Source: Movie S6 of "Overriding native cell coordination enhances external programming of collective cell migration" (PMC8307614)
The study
The authors grow rectangular monolayers of primary mouse skin keratinocytes and use a direct-current electric field as an external migration cue (electrotaxis). They vary cell-cell adhesion, mainly through calcium in the medium, and test how it affects the response to the field.

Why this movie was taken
Calcium can act on cells in ways other than adhesion, so here the monolayers are treated with DECMA-1 (50 µg/mL), an antibody that blocks extracellular E-cadherin, without altering calcium. Three monolayers are shown side by side, labelled by calcium level: 1.0 mM (high, left), 0.3 mM (medium, centre) and 0.05 mM (low, right), all with DECMA. Imaging appears to be greyscale phase contrast with no fluorescent marker; label colours only identify the conditions. There is 1 h without field, then 8 h at 2 V/cm along the horizontal axis; a red circle beside the clock marks stimulation. 10 min per frame, 0 to 540 min. Scale bar 500 µm.

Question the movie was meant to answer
With E-cadherin blocked, how do monolayers at each calcium level, including their left and right edges, behave before and during the field?

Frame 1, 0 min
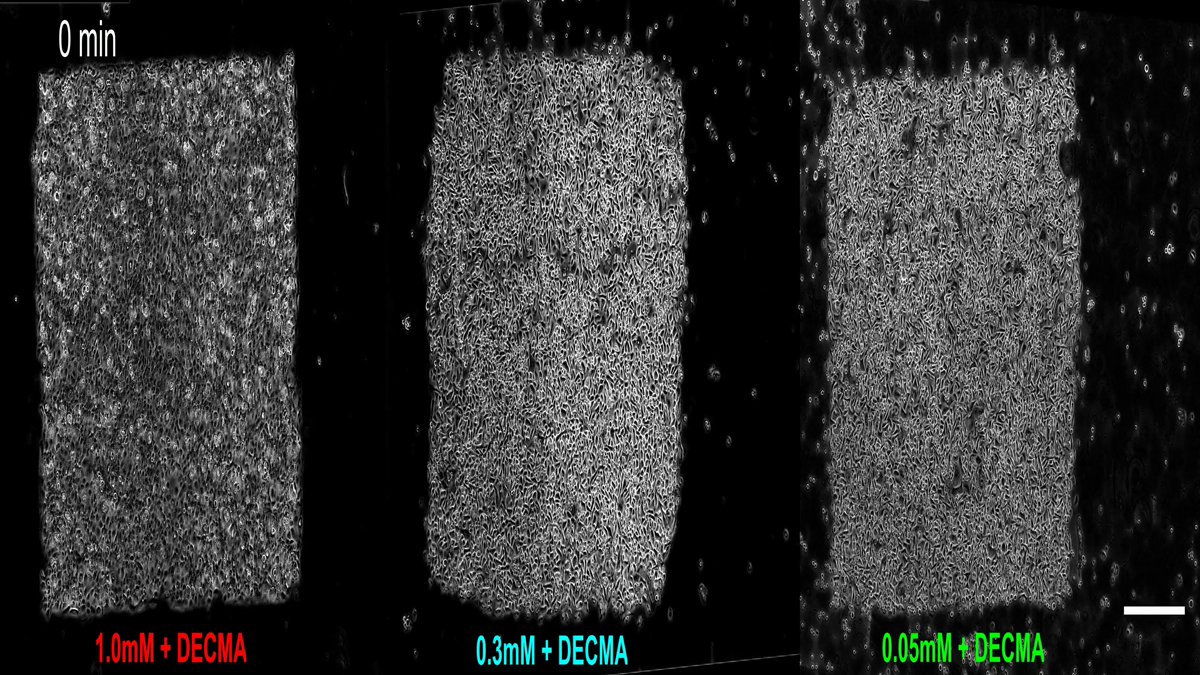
Three sheets of primary mouse keratinocytes sit at rest before the field, each a crowd of motile cells that can move as a tissue only as far as its junctions transmit force. Calcium stiffens the outer part of E-cadherin so that neighbours can bind, and E-cadherin couples through catenins to actin. DECMA-1 should block that binding in all three sheets, while calcium still differs and can support P-cadherin, desmosomes and differentiation. In other work, keratinocytes in a DC field migrate toward the cathode (PMC5756539), so the field will give every cell the same directional cue. The test is whether strongly adhesive sheets, whose edge cells normally pull outward and resist that cue, become steerable once E-cadherin is blocked.

At 1.0 mM the cells still form a flat, continuous sheet with faint boundaries, dotted with bright, rounded cells that are probably loosely attached or lying on top. At 0.3 and 0.05 mM a bright phase halo outlines most cells, which are individually distinct with small gaps, as expected for weak contacts. Cells in all three sheets have almost no shared orientation yet; the frame is stretched about twofold across the field axis, which makes them look narrower than they are. Single cells lie outside these sheets, most at 0.05 mM. All side edges remain nearly straight, so none has spread far, and one frame cannot show how completely the antibody works.

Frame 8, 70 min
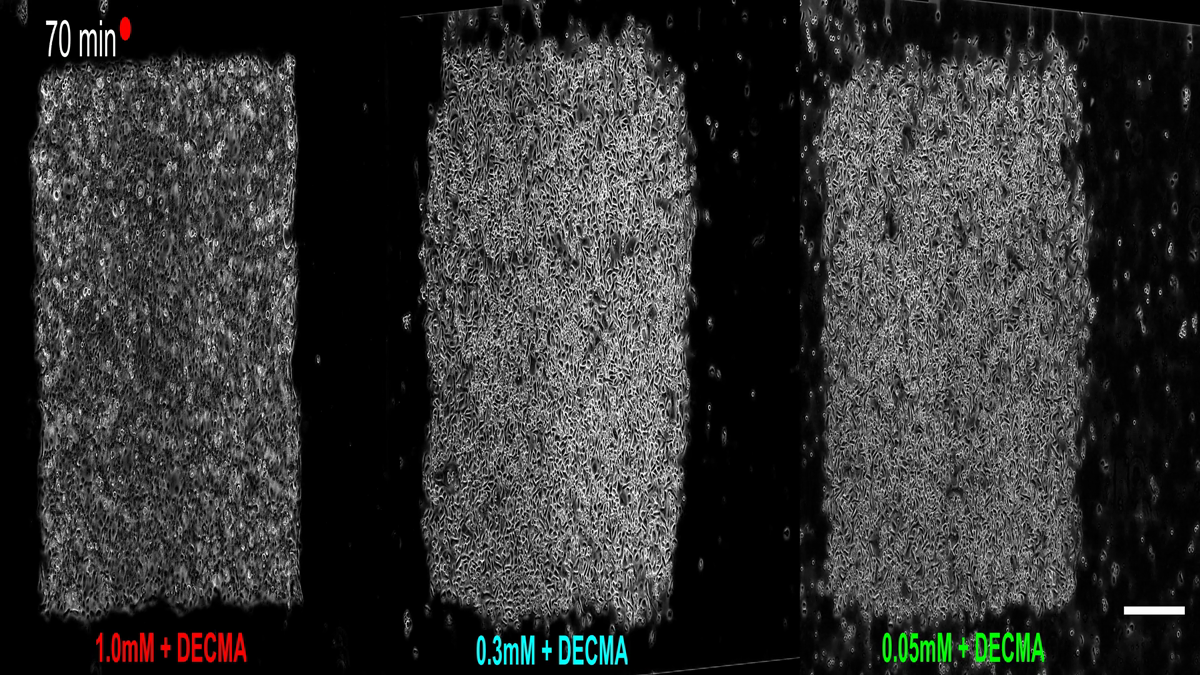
During the field-free hour, cells at 0.3 and 0.05 mM loosen outward into free space while the 1.0 mM sheet barely advances. Edge cells with free space on one side tend to extend lamellipodia that way, and with weak junctions each can move without dragging its neighbours. That fits the ragged borders of the two lower-calcium sheets, which creep out by only a few cell widths at most, on both sides and at the top, where cells project as separate fingers. Gaps inside these sheets shift and change shape, so cells are also exchanging places, with no shared direction.

At 1.0 mM the sheet keeps its outline and continuous texture. Remaining contacts, such as P-cadherin or desmosomes, or slower motility of more differentiated cells, could hold it; the movie cannot separate these.

The field has been on for only about 10 minutes, and no sheet yet shows a clear sideways bias. Polarity may already be reorienting, but displacement needs longer to accumulate, so this spreading is mainly the baseline.

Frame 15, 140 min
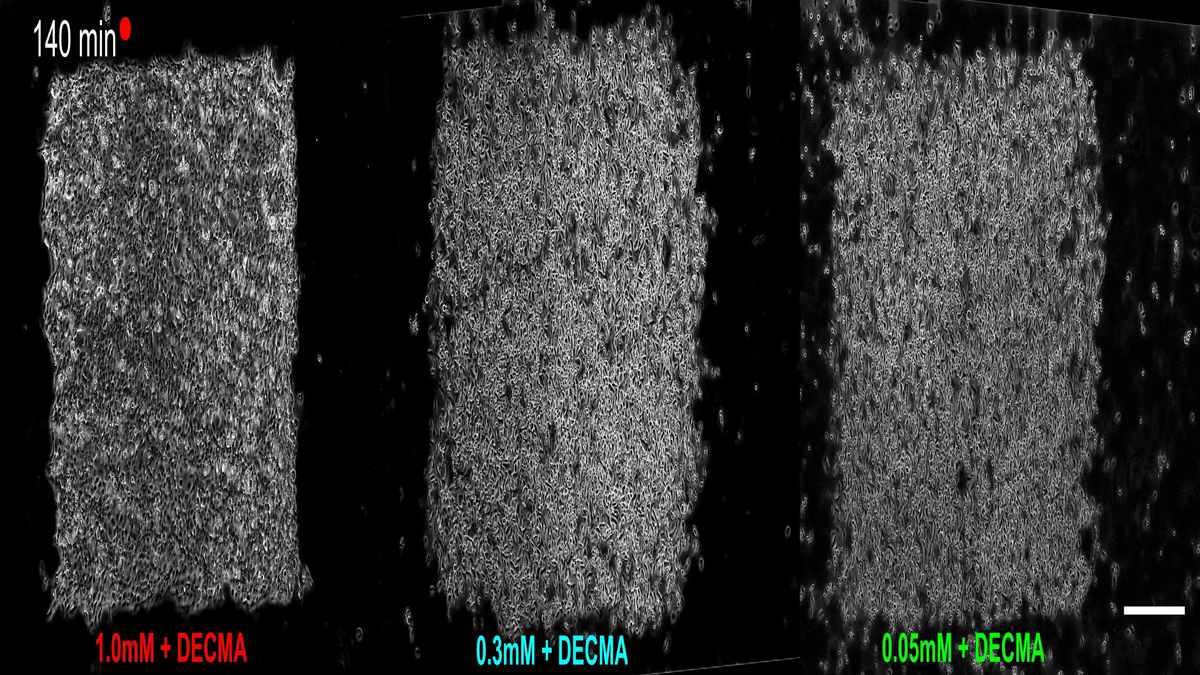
The field now steers cells in all three sheets to the right, probably toward the cathode, and the sheets differ in whether their edges let that motion through. Directed movement begins within 10–20 minutes of field onset and reaches full speed by roughly 40, as expected for a cue that repolarises existing motility. At 0.3 and 0.05 mM the cells and both side edges shift together, the front advancing about 100 µm and the rear withdrawing about 70 µm. Sideways movement now outweighs the earlier outward creep, as expected if weakly coupled cells can each follow the cue without an edge holding them back.

At 1.0 mM the interior moves just as fast, about 1.6 µm/min, so these cells sense the field and crawl well. Yet the right edge does not advance and even draws back slightly in places, while the left edge withdraws about 90 µm and becomes scalloped, so the sheet narrows. The limit therefore lies at the boundary, not in slow cells. Calcium-dependent contacts that survive DECMA-1, or incomplete blockade, could hold that margin.

Cells and gaps also lengthen across the field axis, most clearly at 0.05 mM. Many cell types align perpendicular to such fields (PMC8962779); crowding could add to it, especially at 1.0 mM.

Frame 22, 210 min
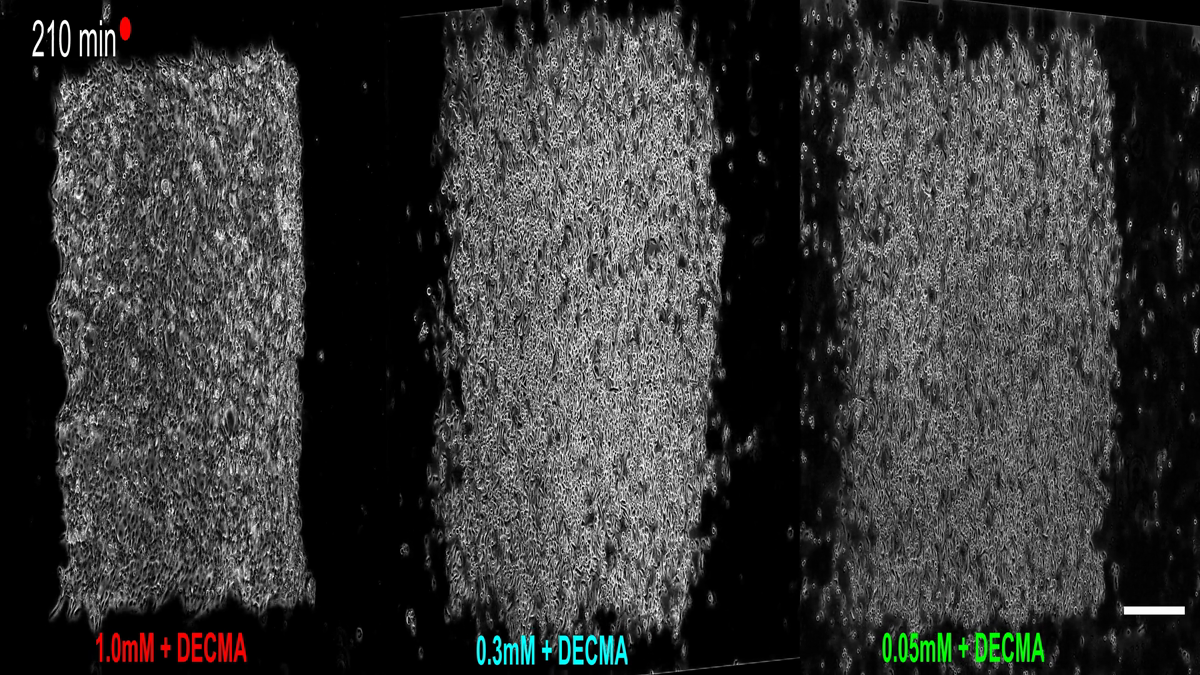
Sustained field exposure now carries the two lower-calcium sheets along as loose crowds, with front, interior and rear all moving rightward. At 0.3 mM front and rear keep pace, each shifting about 120–140 µm in 70 min while the interior moves at about 1.6 µm/min. At 0.05 mM the front gains about 130–150 µm, roughly 2 µm/min, but the rear withdraws only about 80–90 µm, so this sheet lengthens along the field. The rear also frays, leaving separate cells behind, and gaps keep opening and closing inside. Presumably each cell steers by its own polarity, and slower or poorly attached cells lag because weak junctions cannot pull them along. Cells stay elongated across the direction of travel.

At 1.0 mM the interior still travels at about 1.6 µm/min, but the front only creeps, about 50 µm, as the scalloped rear draws in by about 75 µm. Middle cells thus move faster than either margin: tissue stretches behind them and crowds up behind the front, where cells have begun to line up along the edge. Partial E-cadherin blockade may let the front yield, helped by pressure from that crowd, while residual calcium-dependent contacts probably restrain it. Slow crawling cannot explain the lag.

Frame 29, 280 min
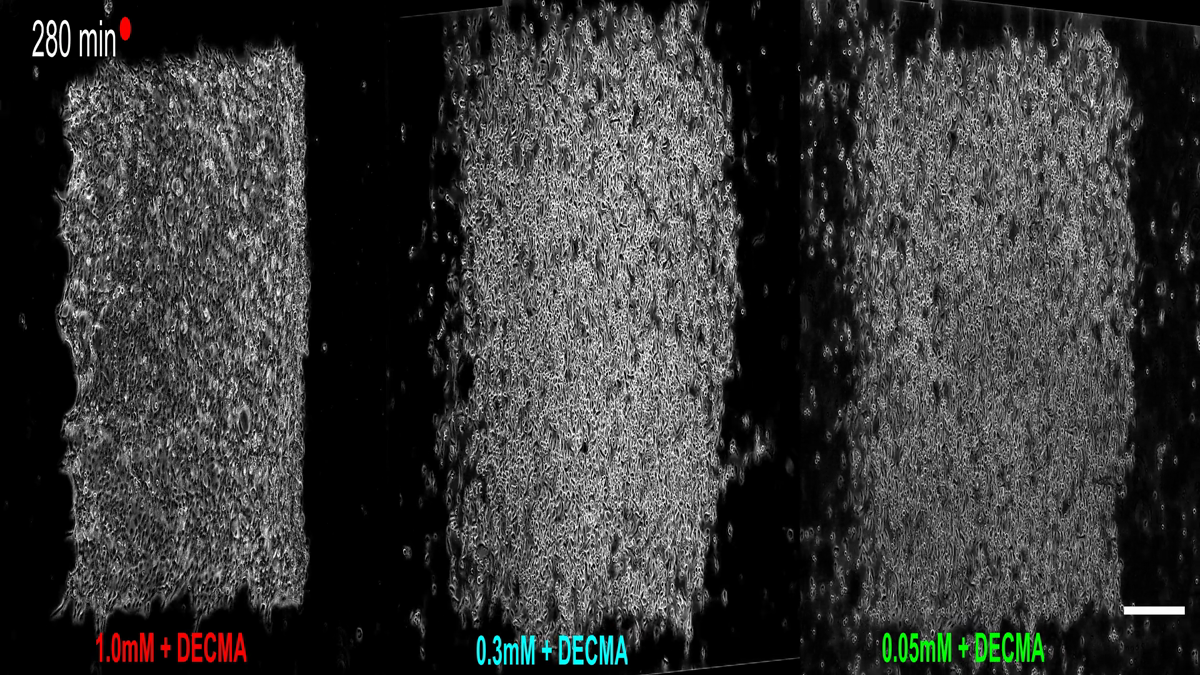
Cells at 0.3 and 0.05 mM keep migrating with the field as loose crowds, with interiors steady at about 1.6–1.7 µm/min. At 0.3 mM front and rear both shift by about 100–130 µm. At 0.05 mM the front gains about 140 µm while the rear withdraws only about 60–80 µm, so that sheet continues to lengthen along the field. The 0.3 mM front bows, with its middle and upper part ahead of the lower part, so weakly coupled regions need not keep pace. Stragglers still trail behind both sheets, and the 0.3 mM sheet also keeps spreading upward, across the field.

The 1.0 mM sheet remains coherent. Its straight front gains only about 35 µm and its rear withdraws about 75 µm, while the cells between them still move at about 1.5 µm/min and crowd behind the front. The trailing quarter of the sheet has already slowed to about 1 µm/min. That rear shows junctions still carrying load: it deepens into smooth scallops lined by stretched cells, whereas the low-calcium rears shed many single cells. Probably a few points stay anchored to the substrate while connected neighbours pull away between them. This favours adhesion left after DECMA-1, acting at both margins, over weak motility as the reason the front lags.

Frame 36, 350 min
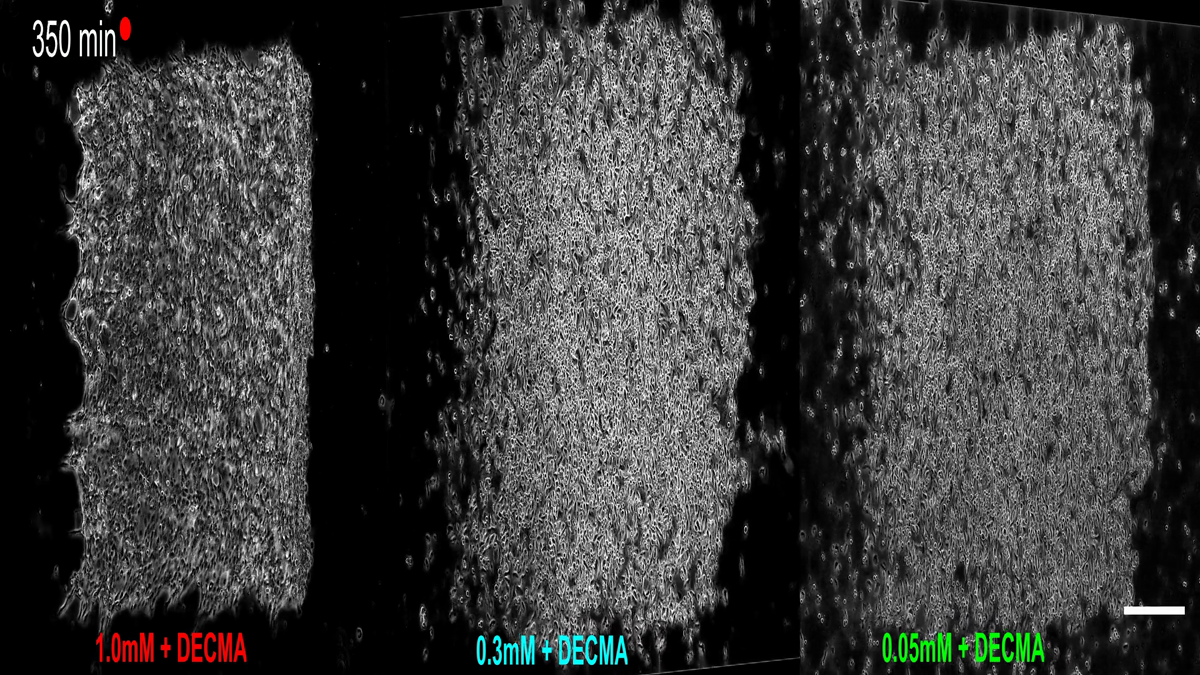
Keratinocytes in the lower-calcium sheets keep tracking the field at a nearly constant pace, so the response shows no sign of fading after almost five hours. Both fronts gain about 100–150 µm, still roughly 1.5–2 µm/min, while the rears follow more diffusely and leave a thinning band of stragglers. At 0.3 mM the front breaks into lobes separated by notches, so neighbouring groups advance semi-independently. A loose cluster ahead of it keeps about the same pace, and so does at least one fully isolated cell, at roughly 1.8 µm/min, so cells do not need the main sheet to steer. A few other isolated objects beyond the front barely move, perhaps poorly attached or dead cells.

The 1.0 mM sheet stays intact, its front creeping about 45 µm and its rear about 60 µm, so it narrows only slightly. Its interior, which first matched the other sheets, has slowed to about 1.2 µm/min in the middle and 0.9 near the rear. Cells lie in curved streams, mostly across the field and densest behind the straight front, consistent with the interior pressing against a slow leading margin and being held back in turn. Anchored points still separate the rear scallops, suggesting that contacts remaining after DECMA-1 transmit tension.

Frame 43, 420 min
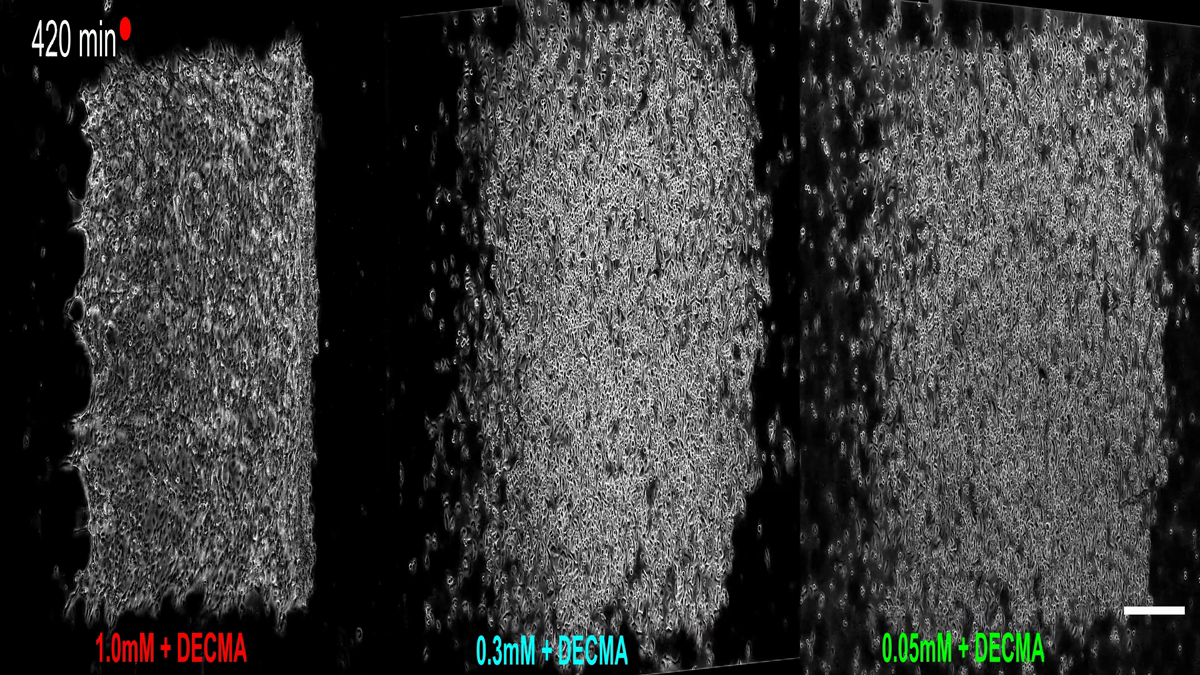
After six hours of field, the weakly coupled cells are still steering. The 0.3 and 0.05 mM fronts each gain another 100–130 µm, about 1.5–2 µm/min, with interiors still near 1.6 µm/min, so cue sensing and motility show little adaptation. Their rears follow as broad, thinning bands of single cells. At 0.3 mM the main front closes much of the gap to the cluster ahead, while the lowest part of the front still lags. Local groups therefore differ in speed, though they share a direction.

At 1.0 mM the front creeps only about 30–40 µm and the rear draws in by roughly 60–70 µm, while the interior slows further to about 1 µm/min. Because the less adhesive sheets keep their speed under the same protocol, crowding against the margin is a more likely brake than fading of the cue. Crowded cells behind the straight front form a clear band of streams parallel to it, and the upper leading corner pushes out about 30–60 µm across the field. Probably, cells compressed against the slow margin slide along it toward free space at the corner; perpendicular alignment to the field may guide them. The rear scallops remain continuous, again pointing to adhesion that survives DECMA-1.

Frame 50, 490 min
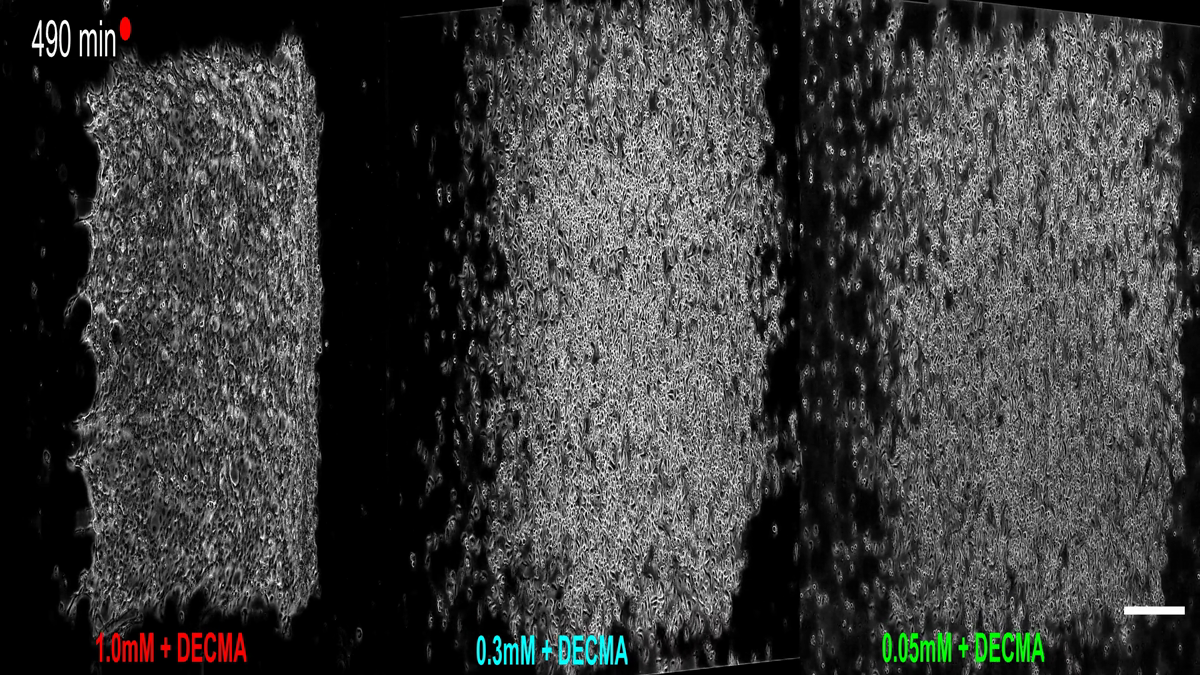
Keratinocytes at 0.3 and 0.05 mM are still steering after seven hours of field, and the interior travels with the margins. At 0.05 mM, a gap just behind the front is carried about 150 µm rightward, close to the front's own advance of about 130–140 µm, roughly 2 µm/min. Because it widens but stays recognisable, cells around it advance at similar speeds without closing it, as expected if each follows the field and exerts little pull on its neighbours.

At 0.3 mM the dense front gains only about 80–100 µm and frays into single cells and small clusters ahead of it. Leading cells can probably detach into free space when so little adhesion holds them. The panel border begins to cut off the farthest ones, so its lead may be underestimated. The rear withdraws by about 80–90 µm.

At 1.0 mM, front and rear both move only about 30–40 µm, so narrowing has nearly stopped, and the interior has slowed to about 0.9 µm/min. Near the middle of the rear, a thin strand of cells that had bridged a hole at a slow point parts between 440 and 450 min, and the hole opens into a scallop. The strand's lower end recoils from its anchorage while the upper part stays behind as a tail, direct evidence that connected cells there were under tension. The other scallops stay intact, so mechanical coupling survives elsewhere.

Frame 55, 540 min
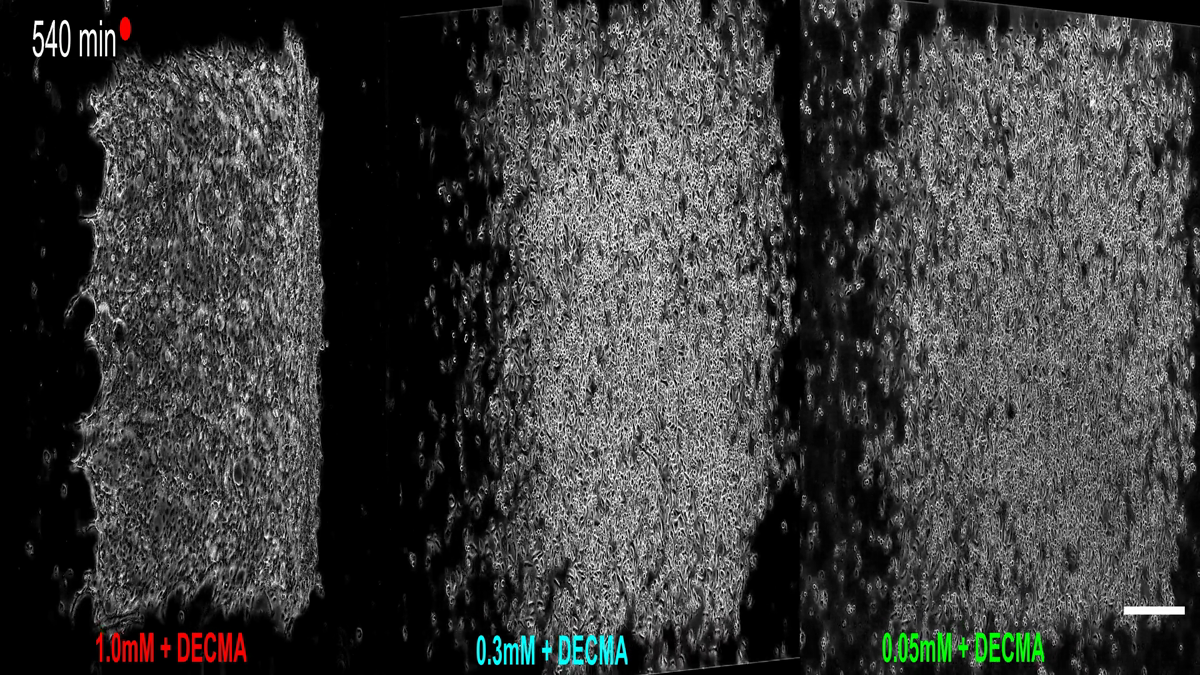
After eight hours of field, directed migration persists at low and medium calcium, while the 1.0 mM sheet still holds its front. At 0.3 mM the dense front gains roughly 60–70 µm in 50 min, about 1.3 µm/min, a little slower than before, as it catches up with its outlying clusters and the fraying rear withdraws. At 0.05 mM the front still shifts about 80–90 µm, though the panel border now cuts off some leading cells, and the diffuse rear follows more slowly. The trailing parts of both sheets have slowed to about 1 µm/min, whereas cells near the fronts keep about 1.5–1.7, so the slowdown belongs mainly to the sparse rear. The large gap behind the 0.05 mM front shrinks and fills early in this interval, so neighbours still rearrange while sharing a direction.

At 1.0 mM the front moves less than about 10 µm, while the rear draws in about 35–40 µm, up to about 50 µm in places and hardly at the anchored points, so narrowing resumes slightly. Interior cells now move at only about 0.75 µm/min, less than half their early speed, against the crowded margin. Probably adhesion surviving DECMA-1 resists at the front and is now slowing the tissue behind it. Blocking E-cadherin has therefore not equalised the sheets, but without untreated controls this movie alone cannot show how much steering DECMA-1 added.

